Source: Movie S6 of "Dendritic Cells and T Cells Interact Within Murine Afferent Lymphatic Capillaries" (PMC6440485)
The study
The authors use intravital microscopy of inflamed ear skin in living mice to follow dendritic cells (DCs) and T cells in and around afferent lymphatic capillaries.

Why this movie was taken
It is from the experiment in which the DCs carry the antigen that the labelled T cells recognise. Prox1-GFP mice (lymphatic vessels green) received ovalbumin-specific CD4+ OTII T cells expressing DsRed (red), were immunized with ovalbumin, then challenged with it in the ear to cause delayed-type hypersensitivity inflammation. Wild-type bone marrow-derived DCs, pulsed with OVA 323-339 peptide and labelled DeepRed (cyan), were injected into the ear skin 5 to 6 h before imaging. The file opens with a title card. The supplement says "movies", so there may be more than one clip and the clock may restart; the number is unsure. Images are 3D reconstructions of z-stacks, 30 s apart, played at 10 frames/s (300x). Printed clock is h:min:s; the last usable frame reads 0:45:00. Scale bar 30 µm.

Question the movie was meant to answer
How do the DCs and T cells inside the capillary move and behave relative to each other over time?

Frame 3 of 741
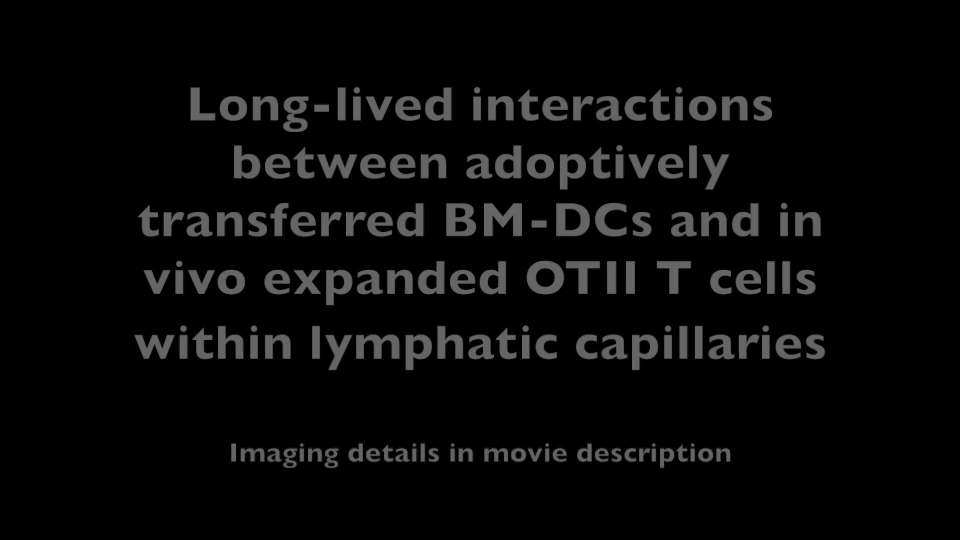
Afferent lymphatic capillaries drain the skin: blind-ended tubes of Prox1-expressing endothelium, into which dendritic cells (DCs) squeeze through gaps between loosely joined cells, guided largely by CCL21 acting on CCR7. In other studies, DCs and T cells inside these capillaries crawl along the endothelium, because lymph flow there is too slow to carry them; passive transport begins downstream in the contractile collectors. Effector and memory CD4+ T cells leave inflamed skin by the same route, so both cell types share a narrow lumen.

Here the injected DCs should display OVA 323-339 on MHC class II, the complex that the OTII T-cell receptor recognises. In lymph nodes, such recognition raises calcium in the T cell, delivers a stop signal and strengthens LFA-1 to ICAM-1 adhesion, holding the pair together for minutes to hours. The experiment asks whether this can happen inside the vessel, before the node. If so, T cells should slow, stay against DCs or move with them; mere crowding should give brief, passing contacts.

No cells are visible yet. The title card announces long-lived interactions between DCs and in vivo expanded OTII cells, which is the authors' conclusion; the tissue's starting state remains unknown.

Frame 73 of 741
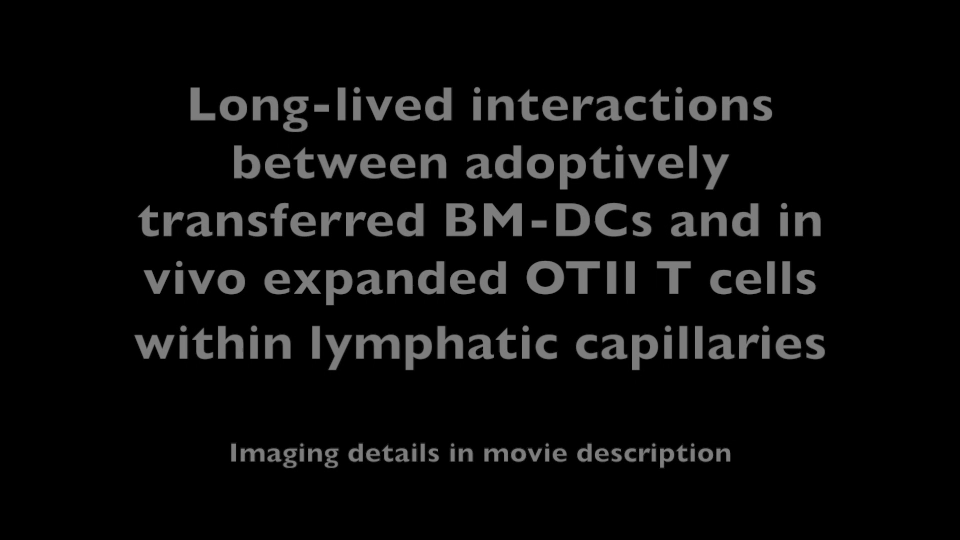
No cells or vessel have appeared yet: the title card is still showing, so this interval says nothing about how the DCs and T cells behave, and no biological time can be counted from it.

The card's wording does matter for what follows. "In vivo expanded" means the OTII cells had already divided in the mouse after immunization, so those in the ear are probably effector or memory cells rather than naive ones. In other work, such cells respond to less antigen and need less co-stimulation than naive cells, so peptide-bearing DCs could plausibly engage them in the skin's lymphatics, without the specialised setting of a lymph node. Because the DCs were injected 5 to 6 h before imaging, some pairs may already be in contact when the recording starts, in which case any contact time measured would be a minimum.

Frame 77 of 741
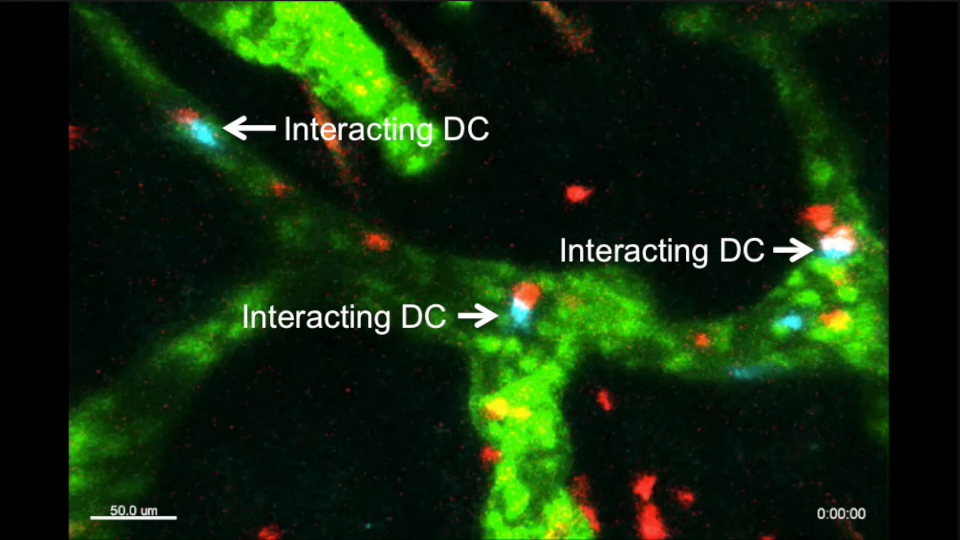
At the first time point (0:00:00), three DCs in a branching network of Prox1-GFP capillaries already have OTII cells pressed against them: one in a narrow branch, one at the central junction and one at a junction at the network's edge, where T cells cluster around the DC. As suspected, these contacts began before recording, so their measured durations will be minimums. DsRed and DeepRed overlap where the partners meet, which fits close apposition, but in a projected stack one cell lying over another would look similar. The "interacting" labels are the authors' judgement; persistence must test it.

Not every cell is paired. Other OTII cells lie alone along the capillaries or in the surrounding tissue, and at least two DCs near the edge junction have no clear T-cell partner. These are useful internal comparisons: if peptide recognition holds the pairs together, unpaired T cells should move more freely. Junctions may also simply collect cells, so clustering alone does not show recognition.

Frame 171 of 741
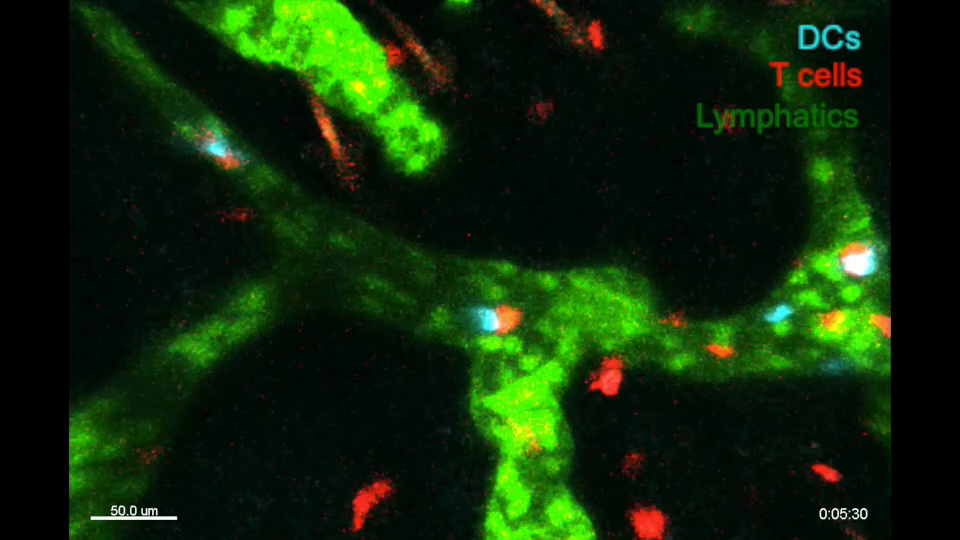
All three marked DCs still have T cells against them after 5.5 min, so these associations already outlast a chance passing touch, yet the partners are not rigidly locked. The central pair turns as it moves a short way, its T cell ending on the side away from the direction of travel. In the narrow branch, one of two lone T cells runs along the branch from the fork and reaches the near end of the DC at 5 min, while the first T cell is still against its far end; by 5.5 min most T-cell signal lies at the near end. This DC has therefore gained a second T cell, and the side change need not mean that the first one crawled around. At the edge junction one T cell moves past the DC and away, while T-cell signal still overlaps the DC. Mobile attachment would fit antigen recognition, though continued LFA-1 adhesion or crowding could also produce it.

The unpaired cells vary. One DC glides about 45 µm along the capillary wall toward the edge junction (by the printed bar), roughly 8 µm/min, a pace that fits crawling, while another hardly moves. One unpaired T cell nearer the edge junction shifts only slightly, so low motility alone does not prove recognition.

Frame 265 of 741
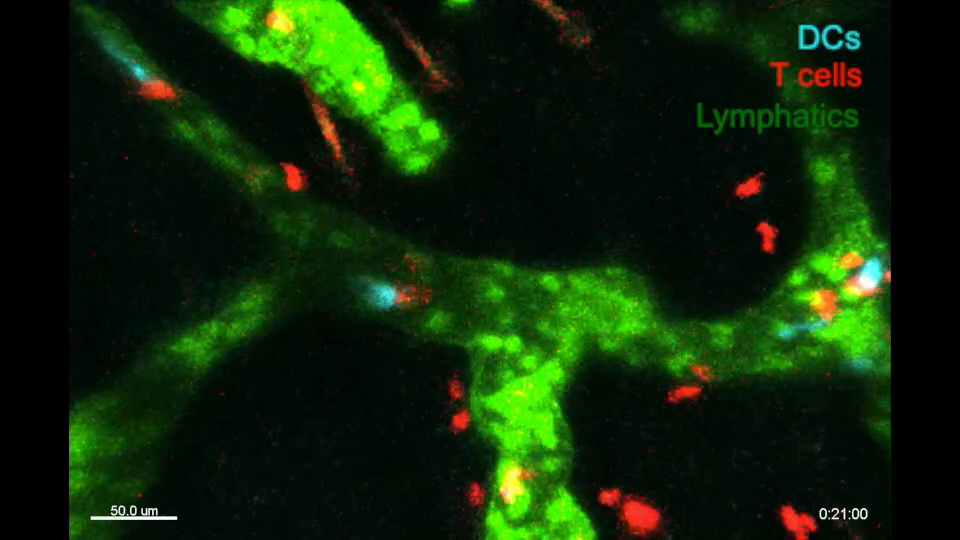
Two DCs now travel through the capillaries with T cells at the rear, as if they migrate as units. The central DC leaves its junction and crawls about 60 µm (by the printed bar) in 15.5 min, roughly 4 µm/min, stretching as it goes while a T cell stays at its trailing end; at 20.5 min another T cell passes across this partner, so a swap is unlikely but possible. The narrow-branch DC moves slowly at first, with T-cell signal briefly at its front, then crawls outward at about 5 to 9 µm/min with T cells behind. Another lone T cell runs up the branch and merges with its cluster at 14 min, so this DC gathers T cells rather than keeping one original partner. The elongated DCs and differing speeds suggest active crawling rather than flow; the T cells may be towed by adhesion at the DC's rear or may follow.

The edge DC shifts only slightly while its cluster reshuffles. Only the central contact, then, has probably lasted 21 min with one partner.

The DC that had glided along the wall has stopped. The other unpaired DC near the edge junction, which had hardly moved, stretches into a thin strand; several T cells touch it for a minute or two, then move on. Proximity alone therefore does not secure attachment. Yet one unpaired capillary T cell also moves little, so slowness remains weak evidence for recognition.

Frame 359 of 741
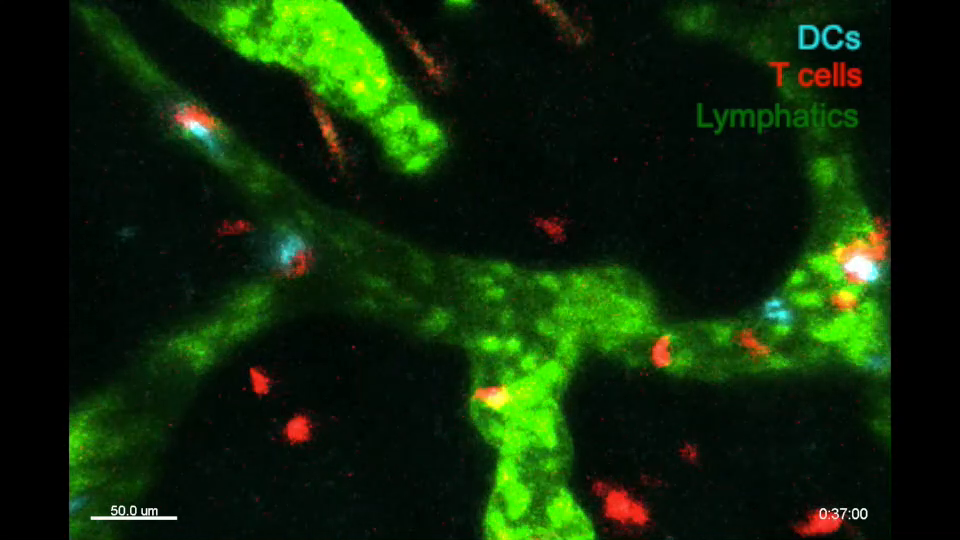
The DC in the narrow branch reverses direction, strong evidence that it crawls rather than drifts on lymph flow. Two T cells can be told apart behind it at 22.5 min. As it continues outward until about 24 min, one keeps contact and the other is left behind. The DC then returns toward the left-hand fork at roughly 6 µm/min (by the printed bar), and the T cell that kept contact ends up at its new rear, as if adhesion lets it slide. The other T cell stays within about 20 µm of where it was dropped until the DC meets it again at about 28.5 min and their signals merge. A contact can therefore break and probably re-form within minutes.

The central DC meanwhile approaches the same fork from the opposite side at about 4 µm/min, then almost stops, its T cell mostly at the rear. This contact is the clearest: one T cell has probably stayed with a migrating DC for 37 min, as expected for recognition. Another T cell passes close by without staying, possibly outside the lumen.

The edge DC remains nearly stationary among shifting T cells, so its individual contact times remain uncertain. The thin DC shortens and moves slightly away from that junction; a T cell lies beside it for about 3.5 min, then leaves.

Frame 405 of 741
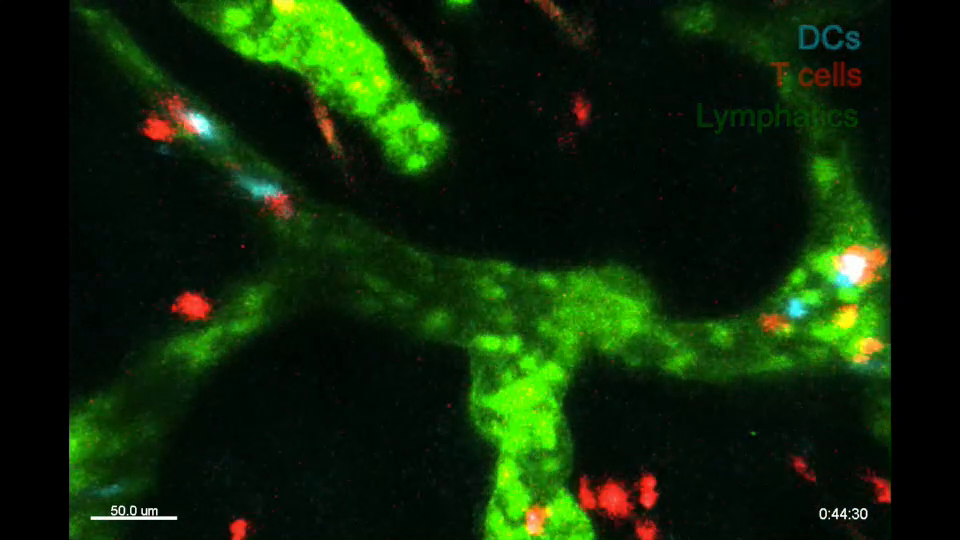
The central DC carries its contact into the narrow branch: it crawls about 40 µm past the fork in 7.5 min (roughly 5 µm/min by the printed bar), lengthening along the vessel with a T cell at its rear throughout. T-cell contact has now lasted at least 44 min. A second T cell reaches the DC's side at about 38 min, draws back by some 10 µm, then lies alongside again until about 43.5 min; after that only one T-cell signal can be resolved, at the rear. One partner has probably been kept all along, but in these last minutes the two may have changed places.

The narrow-branch DC backs outward a little, then returns, while T-cell signal shifts around it. Another T cell arrives from the surrounding tissue, probably still outside the vessel.

Unpaired T cells travel faster: one in the tissue reaches and crosses over or under the left-hand capillary at about 12 µm/min, and another follows the descending branch at roughly 10 µm/min. That contrast fits adhesion slowing paired T cells to DC pace. The edge cluster persists, and the thin DC gains a T-cell neighbour. Without peptide-free DCs here, antigen recognition remains the likely cause, not a demonstrated one.

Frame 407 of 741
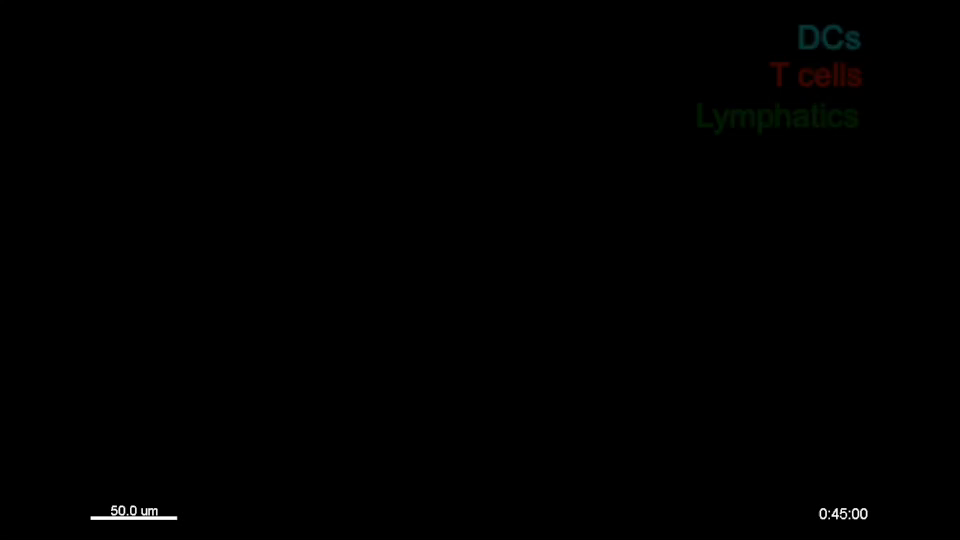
The recorded clip has run out rather than the tissue having changed: DCs, T cells and Prox1-GFP endothelium all vanish together within one 30 s step, which no cell departure or death could do. The 0:45:00 time point therefore carries no biological information, and the last evidence is at 0:44:30.

At that point, T cells were still against the central DC (now in the narrow branch), the narrow-branch DC and the edge DC. Contact is thus cut off at both ends: it was present before imaging and had not ended when it stopped. For the central DC, 44 min is a minimum for T-cell contact, and probably for one T cell, since other T cells only briefly confused its identity. The narrow-branch and edge DCs changed their T-cell company during the clip, so their 44 min is a duration of association, not of one pair. Neither the full duration nor what would end an association can be read here.

The speeds I gave rest on this clip's printed 50 µm bar.

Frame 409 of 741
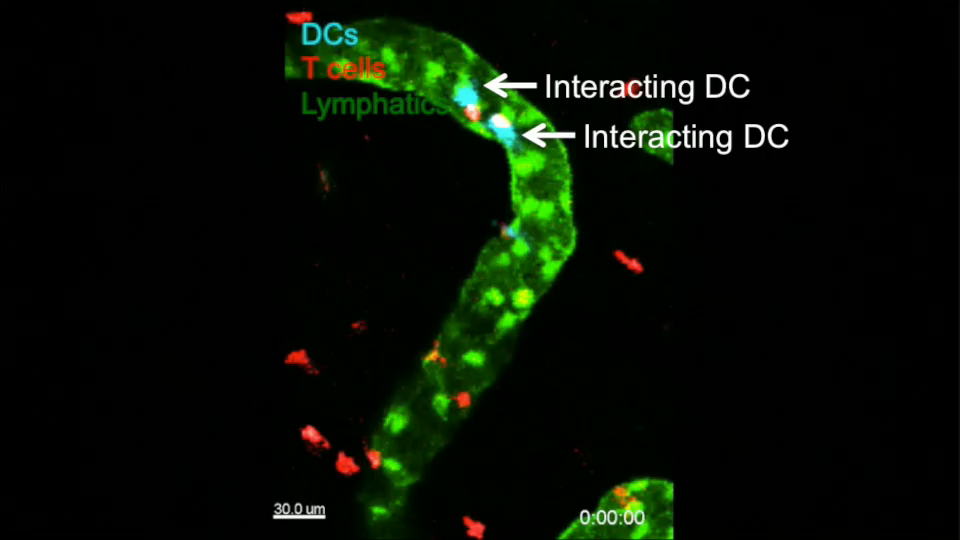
A second capillary now comes into view with its own clock (0:00:00), so these are different cells and nothing carries over from the first clip. Two neighbouring DCs lie inside an unbranched, curving stretch of Prox1-GFP endothelium. Each already has an OTII cell against it, on the side facing the other DC, so these contacts also began before recording. In the second pair, DsRed and DeepRed overlap almost completely, meaning tight apposition or one cell lying over the other.

This vessel is a useful test: there is no junction here to collect cells, and the lumen, roughly 35 µm across, leaves room to pass. If the pairs persist, trapping at branch points or crowding becomes a weaker explanation. A smaller DC signal with a little T-cell signal lies at the inner wall, possibly a DC crossing it, while other T cells lie along the vessel or in the tissue.

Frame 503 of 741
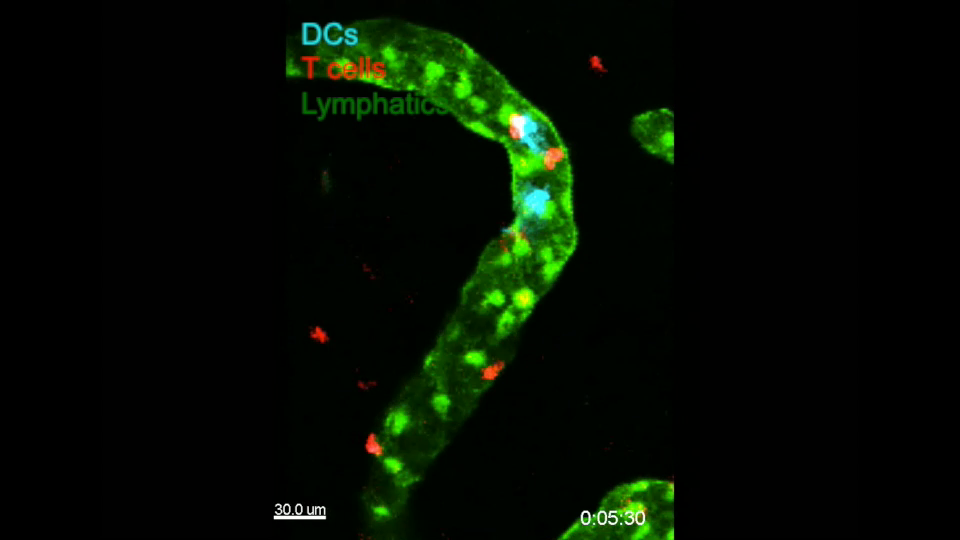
Both DCs crawl the same way around the bend, but their T-cell contacts diverge. The rear DC advances about 40 µm in 5.5 min, roughly 8 µm/min. Its T-cell signal moves from the leading side, through almost complete overlap, to the trailing side, so adhesion probably persists while the T cell slides or is overtaken.

The leading DC loses its partner. It stretches and runs ahead at about 11 µm/min, leaving its T cell behind from about 2.5 min; the following DC draws level with that T cell at 4 min and then has two T-cell signals against it. One DC can thus pass a T cell to the next within minutes, which the word pair hides. Meanwhile a T cell from the tissue reaches the outer wall at 2.5 min, lies along the leading DC's side by 3.5 to 4 min, and by 4.5 min appears inside the vessel outline at its rear. It lets go and lies between the two DCs at 5.5 min, back near the outer wall. It may have entered the lumen or passed above or below it.

Shared direction alone would fit flow, but the stretching and uneven speeds favour crawling. The small DC signal stays at the inner wall with T-cell signal beside it, showing no clear entry. Several tissue T cells leave their positions.

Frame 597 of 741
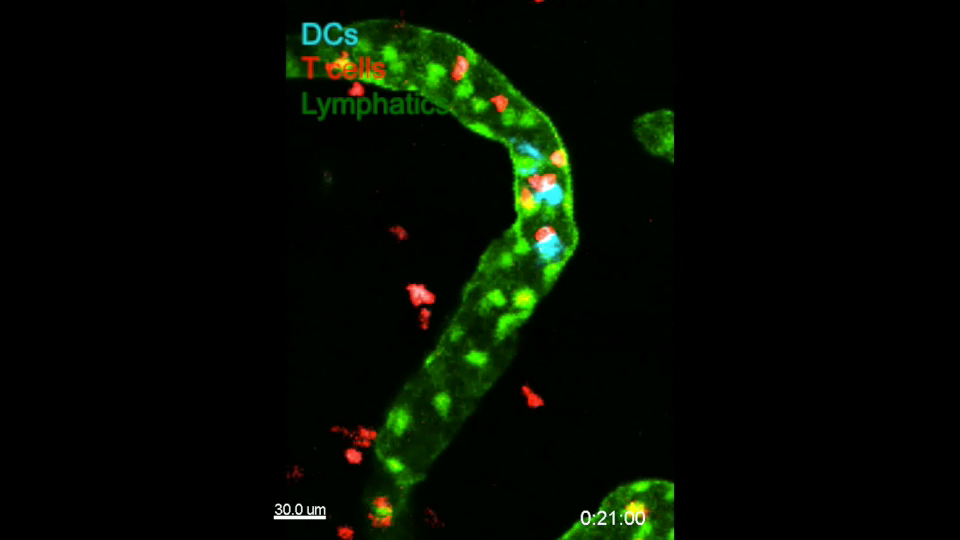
The DCs stall and gather T cells around them instead of continuing along the capillary. Both had been crawling at about 8 µm/min or more, but over these 15.5 min the foremost DC position advances only about 25 µm. The two bodies lie together from about 7.5 to 11 min, then separate. T cells around them increase from two or three to about five by 18.5 min, and each of the lower two DCs has a T cell against it at 21 min. Steady flow would have carried the cells on. Recognition and retention by peptide-bearing DCs would explain this, but a bend that slows cells could too, so it is a weaker control than I suggested.

T cells also come and go across the vessel outline. The tissue T cell that had lain between the DCs is back in the tissue by 7 min. At 13 to 15.5 min one T cell leaves the upper DC's side and another comes along the lumen; they meet at the outer wall, after which one reaches the lower DC and the other lies outside the outline. True crossing would need depth information. Partners may have been swapped in the crowd.

The DC at the inner wall reaches about 10 µm into the tissue at 11 to 13 min, then toward the lower DC at 15.5 min. By 20 min a third, thin DC body lies a little further along the inner wall; it may have entered or only crawled along the wall.

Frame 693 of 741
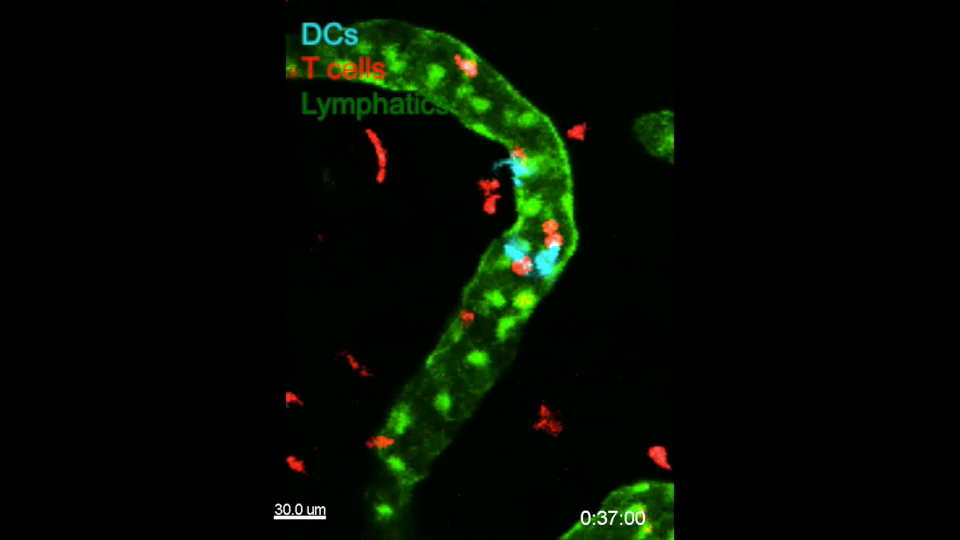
The DCs are patrolling the bend rather than sitting still, and T cells go with them. The lower DC moves about 30 µm deeper by 25 min, then stays within roughly 20 µm. From 21 to 34 min one resolvable T cell remains against it, mostly on the end facing the bend, which is this clip's clearest long contact. Its neighbour passes the bend, returns about 40 µm by 32 min, then stretches and comes down at about 9 µm/min, ending beside the lower DC. One T cell can also be followed against this DC from about 23 to 28 min; after that others arrive and exchange is possible. The reversals again argue for crawling and against steady flow.

Not every neighbour stays. A T cell at the descending DC's leading end at 34.5 min leaves it and crosses the inner-wall outline by 36.5 min, as an exiting cell would, although passing above or below is possible.

The third DC stretches along the inner wall and from about 29 min extends a thin process beyond it: it may be straddling the endothelium, or lying over it.

A tissue T cell reaches the lower vessel, overlaps it from about 23.5 to 31 min, then emerges on the far side, either crossing the lumen or passing above or below it. T cells away from DCs thus remain mobile.

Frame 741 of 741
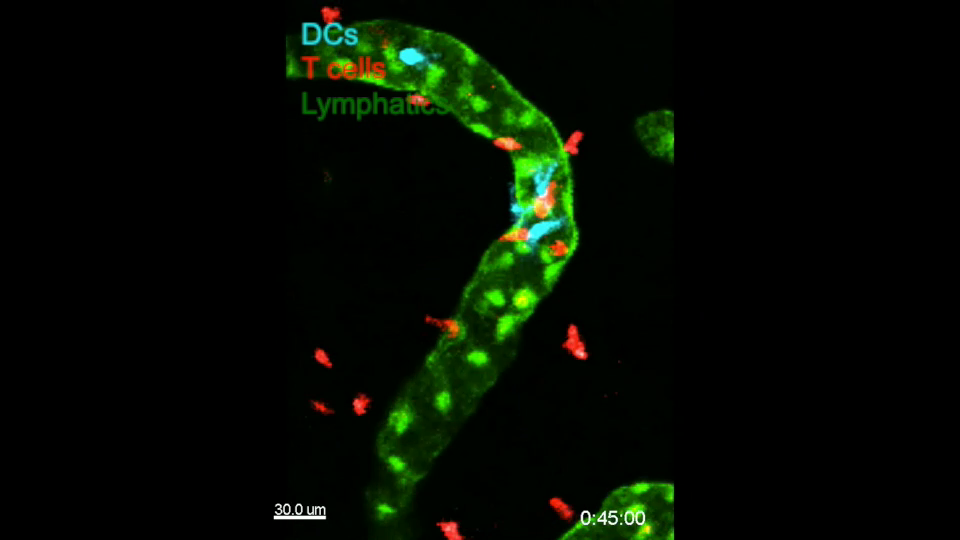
The two DCs crawl past each other inside the lumen, each with a T cell at its rear: from 37 to 38.5 min one starts up the bend while the other continues down. The climbing DC moves at about 5 µm/min. The descending DC turns at about 41 min and returns roughly 40 µm by 45 min, about 10 µm/min, with a T cell at its new rear, as in the first clip. That T cell may have slid round, but another had touched this DC at 38.5 to 39.5 min, so exchange is possible. My contrast between slow paired and fast unpaired T cells is therefore not general.

More T cells converge on the climbing DC. One from the tissue crosses the inner-wall outline and reaches its rear at about 40 min, and another joins from the outer wall, so three briefly surround it. Entry is likely but unproven without depth; a further tissue T cell reaches the lower wall at the end.

Another DC enters along the upper capillary at about 13 µm/min without a stable T cell, heading toward them. Such opposing traffic excludes simple passive drift. The third DC now lies mostly along the inner wall's outer side, touched only briefly by T cells, which makes completed entry unlikely. DC–T-cell contacts again outlast recording, favouring mobile, prolonged association; partner exchange and the missing peptide-free control leave antigen dependence unproven.

